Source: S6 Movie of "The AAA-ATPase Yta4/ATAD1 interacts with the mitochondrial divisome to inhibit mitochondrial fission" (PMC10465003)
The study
The authors work with the fission yeast Schizosaccharomyces pombe and ask whether Yta4, an AAA-ATPase of the mitochondrial outer membrane (homolog of budding yeast Msp1 and human ATAD1), has a role in mitochondrial shape and dynamics. They compare wild-type cells with cells lacking the yta4 gene (yta4Δ), with or without FCCP, an uncoupler that depolarizes mitochondria.

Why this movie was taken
It is the no-drug (0 µM FCCP) condition for yta4Δ cells, one of a set of four movies (wild type and yta4Δ, each at 0 and 0.5 µM FCCP). Living cells are held in a flow chamber on a coated coverslip and filmed by spinning-disk confocal microscopy right after medium exchange. Single panel, greyscale: the bright signal is Sdh2-mCherry, a mitochondrial protein; cell outlines are not marked. Each frame is a maximum projection of 11 planes, 1 min apart; the printed clock runs from 0 to 17 min. No scale bar is visible in the frames seen.

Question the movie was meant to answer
What do the shape, number and arrangement of mitochondria do over time in yta4Δ cells without FCCP?

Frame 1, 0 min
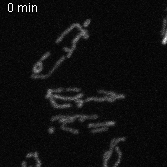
Each rod-shaped fission yeast cell holds a small set of mitochondrial tubules, seen here through Sdh2-mCherry, a respiratory complex II subunit in the inner membrane. From other work, these tubules run along microtubule bundles parallel to the cell's long axis. Their number and length reflect a balance between fission, driven by the dynamin-related GTPase Dnm1 with its outer-membrane adaptors, and fusion of the outer and inner membranes. Yta4 sits in the outer membrane; its relatives Msp1 and ATAD1 pull out mistargeted tail-anchored proteins, so Yta4 could plausibly influence the fission machinery there. These cells lack it, and without FCCP the movie tests how their mitochondria behave when nothing is deliberately depolarizing them.

At the start, the network is mainly tubular, not fragmented. In the three most complete cells, long tubules follow the cell axis, some branching or bending round at the cell ends, and one forms a small ring near a tip. Several shorter rods and a few compact pieces lie apart from them, so each cell appears to hold several separate mitochondria. Because the planes are projected together, some apparent branches may be crossings, and dim links could be missed. One frame cannot show whether gaps are recent divisions.

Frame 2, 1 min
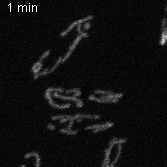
Within a minute, the mitochondria of these yta4Δ cells rearrange but stay tubular, so loss of Yta4 has not frozen the network. In the uppermost cell, two tubule segments that were offset and nearly touching at mid-cell now make one strand, and the earlier side spur there is gone. Fusion could do this, but the join has a step, with the tip of one segment still projecting beside the other, so two ends sliding past each other fit at least as well. Near the opposite tip, the tubule that had curved into this strand now runs on toward the cell end and keeps a side branch to it. The ring near the first tip persists.

In the cell below, the tubule that almost spanned the middle now stops short, leaving a clear gap, and the mitochondria on the far side have drawn into a loop. Fission at a thin link could do this, but so could retraction of two tubules that only touched; the gap would also suit a boundary between daughter cells, which cannot be checked without outlines. In the next cell, the cross-bridge has shifted along the short rod and two parallel rods now lie together, probably by tubule movement. No general fragmentation follows.

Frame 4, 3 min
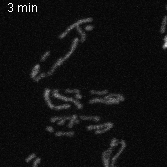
Breaks now outnumber joins in these yta4Δ mitochondria, so the balance over these two minutes tips toward division. In the uppermost cell, the long strand parts from the branch near one end by 2 min, though by 3 min their ends lie almost touching, and the short rod has then come away from the ring at the opposite end. The ring itself now looks like a compact rod, by collapse or by turning edge-on. The mid-cell join holds, but it stays thickened with a tip projecting beside it, so fusion and side-by-side overlap both remain possible.

Two cells below, the long tubule stays continuous until 2 min, then splits into two rods lying end to end, and the cross-bridge loses contact with the lower rod. A hooked tubule in a partly visible cell also becomes two pieces. Splits along single tubules probably reflect Dnm1-driven fission, though Dnm1 is unseen and dim links could remain. If so, fission does not need Yta4; whether it is more frequent without it needs the wild-type movie.

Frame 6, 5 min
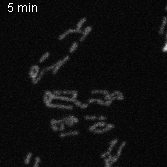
Fusion and fission alternate quickly in these yta4Δ mitochondria, so the earlier tilt toward division did not simply continue. In the uppermost cell, the long strand rejoins the branch by 4 min, then by 5 min breaks near that site and at a second point, releasing a short rod, while the compact piece at that tip joins the branch. In the third cell, the two end-to-end rods likewise reconnect at 4 min and part again by 5, leaving no tubule across mid-cell, and a compact dot near one end joins the long tubule. Such repeats suggest rapid fusion followed by fission, although tubules meeting and sliding apart unfused would look similar.

The two parallel rods in the third cell meet at both ends to form a ring, while tubules in the cell above gather into linked loops and its mid-cell gap narrows. End-to-end fusion could close these loops, but overlap in projection could too.

The ring near the uppermost cell's tip is visible again, so it probably turned edge-on earlier. A side spur, now on the other flank, has reappeared at that cell's mid-cell join, as expected if two tubules lie side by side there and slide along each other.

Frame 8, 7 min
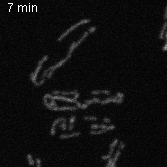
Fusion now appears to outpace fission in the uppermost yta4Δ cell, while the third cell shifts toward smaller pieces, so each cell's balance fluctuates separately. In the uppermost cell, the row of separate pieces reconnects by 6 min into one strand running almost the whole cell length and bending round the tip to the former ring. By 7 min the ring has narrowed or opened and met the nearby short rod as one arm of a hook, while the stretch joining this hook to the strand round the tip has become thin and dim, so whether it is still continuous is unclear. At the other end the branch parts from the strand by 6 min and is gone by 7, leaving a single smooth tubule.

In the cell below, the mid-cell gap closes and a continuous strand crosses it, weakening the daughter-cell boundary explanation, though projected overlap could mimic continuity. In the third cell, the ring opens at one end, a clump resolves into a hook and a rod, and one of the former end-to-end rods divides into a shorter rod and a dot. Fission would suit these changes, but unfolding or tilting could contribute.

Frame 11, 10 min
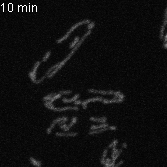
These yta4Δ mitochondria keep breaking and reconnecting within a minute or two, with no lasting drift toward fragments or one fused network. In the uppermost cell, the long strand splits at mid-cell by 8 min and is continuous again at 9 min, with a short rod now lying alongside it. By 10 min the strand, the compact piece at the cell end and the smooth tubule form one long U, by end-to-end fusion or by contact. At the opposite end, the short rod that met the hook at 7 min is apart again at 8 and lies very near it at 9 and 10, so that link may have been only a brief touch.

In the cell below, an isolated rod joins the tubules around one tip. The mid-cell bridge stays in place but is narrowed at one point, and its near end shifts between the arms of the neighbouring loop. One arm of that loop breaks by 10 min; fission would explain this, though a dim link could remain.

The third cell's shift toward smaller pieces does not last: the rod and dot become one rod by 9 min, and hook and rod meet by 10 min. No tubule crosses its middle, so its mitochondria stay in two groups; a division site is possible, but outlines are needed.

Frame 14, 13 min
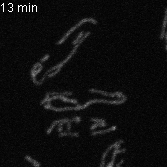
Fusion and fission still roughly offset each other in these yta4Δ mitochondria, but the links differ in how long they last. In the second cell, the mid-cell bridge persists and loses its narrow point by 12 min. By 13 min it is a smooth strand running from the lower arm of a loop into the other half, so fusion is plausible, although its near end met other arms before. The loop's upper arm closes onto this junction at 11 min, then draws nearly free by 13 min.

In the uppermost cell, the U-shaped join round the tip opens at 11 min, almost closes at 12 and is open again at 13. Brief fusion is possible, but two tubule ends that only touch would look the same. At the opposite end, the small ring reappears and the short rod comes close to it again.

The third cell's tubules regroup within each half: the hook and rod, distinct at 11 and 12 min, meet faintly into an arch at 13. Its central gap persists, which fits a division site without proving one.

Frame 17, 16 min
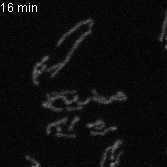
These yta4Δ mitochondria keep remodelling, and the second cell now divides a tubule that had looked stable. Its loop stays nearly closed and linked to the mid-cell bridge until 15 min. By 16 min the lower arm has broken, leaving a short rod, while the upper arm has kinked away from the junction. The clean gap within the arm favours fission. The bridge's end lies beside the new rod, so overlap rather than fusion could account for their join. In that cell's other half, two parallel arms draw together into a thicker strand, by side-to-side contact or by turning in projection.

In the third cell, the hook and rod that had just met in an arch part by 14 min and stay apart, so that join was brief and may have been only contact. In the uppermost cell, the thin arm running from the long strand round the tip to the ring breaks by 16 min: one part stays on the ring as a tail, and the strand's stub now points straight at the ring beside the free side spur. The short rod touches the ring again, and at the opposite tip the gap nearly closes. Without Yta4, both breaks and reconnections continue, without general fragmentation.

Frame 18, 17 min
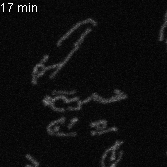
These yta4Δ mitochondria end the movie as they began, mainly tubular and still exchanging connections. In the second cell, the rod cut loose by 16 min stays separated from its parent arm, strengthening the case for fission there. Its other end now bends smoothly into the mid-cell bridge, so a persistent link or re-fusion is plausible. The outer parallel rod pulls clear of the loop, and the thick strand at the far tip opens into a fork, favouring side-to-side contact there over fusion.

In the third cell, the hook meets the lower rod to make a C, probably by fusion, while the central gap persists. In the uppermost cell, the strand's stub, cut from its route round the tip a minute earlier, now meets the ring directly, while the side spur beside it stays free; at the opposite tip the gap reopens. Rapid loss and remaking of a link between the same two mitochondria would fit fission then fusion, or contact alone. Without Yta4 or FCCP, 17 minutes bring continual remodelling but no general fragmentation; whether the rates are altered needs the wild-type movie.

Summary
Fission yeast mitochondria form tubules that, from other work, lie along microtubules. Dnm1-driven fission and membrane fusion are known to set their length and number (PMC10112971). Through Sdh2-mCherry, these yta4Δ cells show mainly tubular mitochondria from 0 to 17 min, with links that open and close within a minute or two. By 3 min breaks outnumber joins: in the third cell a long tubule splits into two end-to-end rods, rejoins at 4 and parts again at 5. By 7 min the uppermost cell has longer strands while the third holds shorter pieces, so the balance differs between cells. The second cell's mid-cell gap, open from 1 to 4 min, is bridged by 6 and stays bridged, though narrowed around 10 to 11; by 16 min an arm of its loop breaks, and it is still broken at 17. The uppermost cell's link round one tip forms at 10, opens at 11, nearly closes at 12 and is open at 13. Fission and fusion probably drive much of this, but tubule movement and overlap in projection contribute.

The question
Without FCCP, yta4Δ mitochondria stay tubular and roughly aligned with the cell axis, with recurring branches, loops and rings. Their number fluctuates without a lasting rise: about nine separable pieces can be counted in the field at both 0 and 17 min, and roughly 8 to 13 between. The uppermost cell goes from several pieces at 0 and 3 min to two long strands plus a hook at 7 min and remains mostly long strands at 13 and 17, whereas the third cell, which has a long tubule until 4 min, holds short pieces from 5 min on. The same count applied to the companion movie of yta4Δ cells in FCCP rises from about 16 to 24 as pieces shorten, so fragmentation would have been noticed here; wild-type cells without FCCP also stay tubular and keep changing connections. The movie answers clearly that there is no general fragmentation, and partly how arrangement changes, because fusion cannot be separated from contact. It cannot show whether loss of Yta4 alters fission or fusion rates; that needs many more cells of both strains, with and without FCCP.

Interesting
1. Connections recur at the same place, as at the uppermost cell's tip (joined at 10, nearly closed at 12 and 16 min, open between). This could be brief fusion followed by fission, or tubule ends that only touch. I am confident of the repeated close approach, unsure of fusion. Matrix photoactivation would show whether contents mix; faster imaging with tagged Dnm1 would show whether fission machinery marks the breaks.

2. A small ring near that cell's other tip is seen at 0, 5, 13 and 17 min, but looks like a rod at 3 and a hook at 7. It may be one ring that tilts and opens, or a tubule repeatedly curling at the cell end. Between 15 and 17 min the strand linked to it round the tip is cut and then meets it directly. My confidence that it is one ring is low to moderate. Three-dimensional stacks with labelled microtubules would help.

3. The third cell's mitochondria stay in two groups across a central gap from 5 to 17 min, with no tubule crossing once the last one parts, while the second cell's tubule bridges mid-cell. The third cell may be dividing and partitioning its mitochondria. My confidence is low without outlines; labelling the septum or actomyosin ring would test it.

